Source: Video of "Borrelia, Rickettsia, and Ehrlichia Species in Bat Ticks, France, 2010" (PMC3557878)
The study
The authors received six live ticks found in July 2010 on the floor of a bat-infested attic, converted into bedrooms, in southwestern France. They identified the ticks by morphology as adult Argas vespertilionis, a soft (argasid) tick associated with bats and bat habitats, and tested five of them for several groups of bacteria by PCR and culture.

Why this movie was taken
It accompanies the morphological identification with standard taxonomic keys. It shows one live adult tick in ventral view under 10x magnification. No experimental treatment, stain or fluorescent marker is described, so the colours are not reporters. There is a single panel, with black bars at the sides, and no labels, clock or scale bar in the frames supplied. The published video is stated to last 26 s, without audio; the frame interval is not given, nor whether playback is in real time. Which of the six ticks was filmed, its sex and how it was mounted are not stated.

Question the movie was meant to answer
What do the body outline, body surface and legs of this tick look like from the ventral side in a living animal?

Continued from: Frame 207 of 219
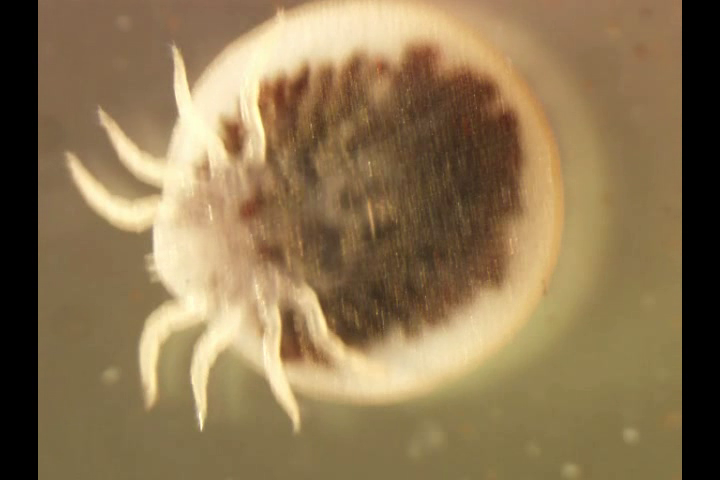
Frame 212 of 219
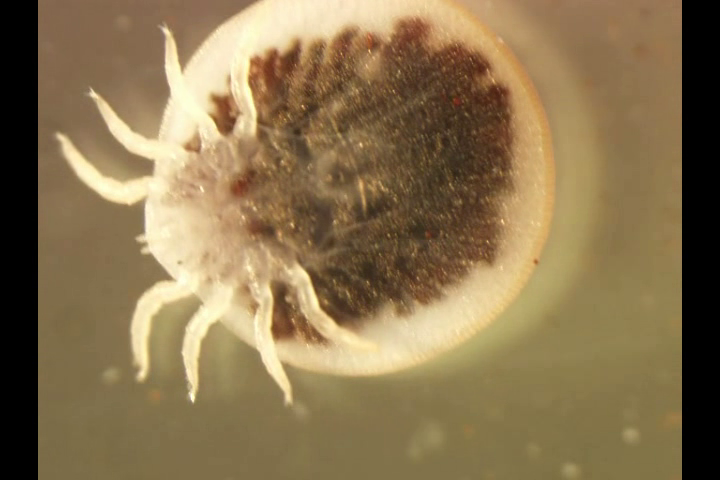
The tick is still being carried belly-up and shows no clear effort of its own. It continues toward its anatomical left by about 6% of its body width, with almost no forward component, moving quickly at first, almost halting, then shifting again. The presumed anus, gut lobes and hind margin travel together against stationary soft background specks, with at most a degree or so of turn. The legs keep their bends and a sharp speck beside the body travels with it early in the interval, so these steps fit intermittent movement of the support better than righting strokes. Muscle tone and haemolymph pressure probably still keep the legs extended.

During the near-halt, the pale threads sharpen and are seen to branch backward over the gut from near the hind leg bases. In a dissected hard tick, web-like tracheae arise at spiracles between the third and fourth legs, whereas the pale Malpighian tubules are wider and join the hindgut and rectal sac (PMC12662628), so tracheae remain the better reading. The midgut caeca regain crisp edges in the same lobed pattern, without visible peristalsis.

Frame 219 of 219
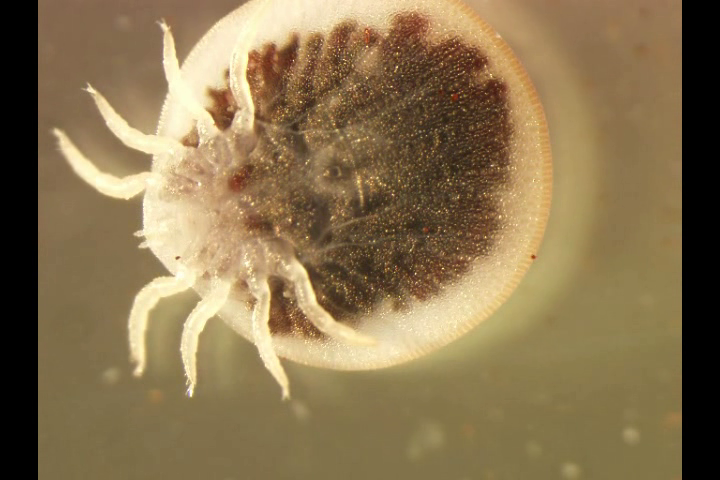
The tick comes to rest, still belly-up, and ends the movie quiescent. It creeps only another 1-2% of its body width, mostly toward its anatomical left, then holds still. Leg tips and hind margin shift together against fixed specks and every leg keeps its bends, so this is probably the tail of the earlier displacement. With that sliding over, the tick does not resume struggling, so motor drive stays low, although muscle tone and haemolymph pressure probably still keep the legs extended.

Stillness and better focus show the body wall clearly: closely packed radial striations line the margin, and fine granulation covers the venter. In argasid ticks such folded, textured cuticle accommodates stretching during a blood meal, and marginal sculpture helps separate *Argas* species. The sharper anal ring and paired palps keep their places.

The pale threads still branch over the gut, favouring tracheae. The caeca hold the same lobed pattern, with no visible peristalsis, so the blood reserve stays put over this short recording.

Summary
The tick lies belly-up. Its legs, anus and probably palps are exposed, and what is probably a blood-filled midgut shows through its cuticle. Ticks generally move by leg flexor muscles working with haemolymph pressure, and this tick switched between bouts of motor drive and quiet posture.

It struggled at first (frames 1-22), swinging about a rear pivot by up to about 35°, then paused abruptly with only small limb adjustments until about frame 110, roughly 10 s of playback. Struggling resumed at about frame 113 and lasted to about frame 165, with the front end rocking repeatedly, mostly through 10-25°. Turns often opposed backward front-leg strokes, suggesting that these legs supply much of the torque, but the tick never righted itself.

From about frame 166 the camera zoomed in. Between frames 184 and 212 the tick was carried back and forth with its leg bends largely unchanged. Sharp specks beside it moved with it in the measurable steps while the out-of-focus background mostly stayed still, so the surface holding it was probably moved by the operator. This handling provoked no new struggling, and it cannot show whether the claws gripped. The tick was still by frame 219. The gut lobes showed no visible peristalsis. Frame numbers serve as times; 219 frames over the stated 26 s give about 0.12 s of playback per frame, but real-time playback is not confirmed.

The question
The movie answers clearly for general form and partly for fine taxonomic detail. The living tick has a nearly circular body that narrows slightly at the leg-bearing front. No hard plate is evident on the venter. The cuticle is finely granular, with closely packed radial striations at the margin (frame 219, and less clearly frame 47).

Four pairs of slender, pale, jointed legs arise in the front half. The first three pairs reach beyond the margin, while the hindmost pair folds over the venter (frames 196 and 219). Leg tips probably bear paired claws (frame 103). The hypostome, genital opening and sex are unresolved and there is no scale, so the movie supports but cannot alone establish the species.

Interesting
1. *Struggling came in bouts, with turns often opposing front-leg strokes (frames 113-165).* This could be righting behaviour using rhythmic, walking-like motor drive; in frames 124-152 the body rocked about once every five frames. The rocking is certain and the coupling fairly so; the purpose is a guess. Film several inverted ticks at a known frame rate on rough and smooth supports, tracking legs and body.

2. *Probable blood fills radiating midgut lobes, with patches reaching forward between the leg bases (frames 196 and 219).* Paired anterior caeca could add storage for long fasts. I am fairly confident about gut, less about contents and pairing. Dissection or micro-CT would test the anatomy, host-DNA PCR could identify the meal, and longer filming could reveal slow peristalsis.

3. *Pale threads branch backward over the gut from near the hind leg bases (frames 47, 202 and 219).* They may be tracheae supplying the gut with oxygen. Confidence is moderate: their branching and their origin near the spiracles argue against Malpighian tubules, which in a dissected hard tick join the hindgut and rectal sac (PMC12662628), but overlap could mimic branching. Dissection, looking for air-filled, ringed tubes leading to the spiracles, would decide.

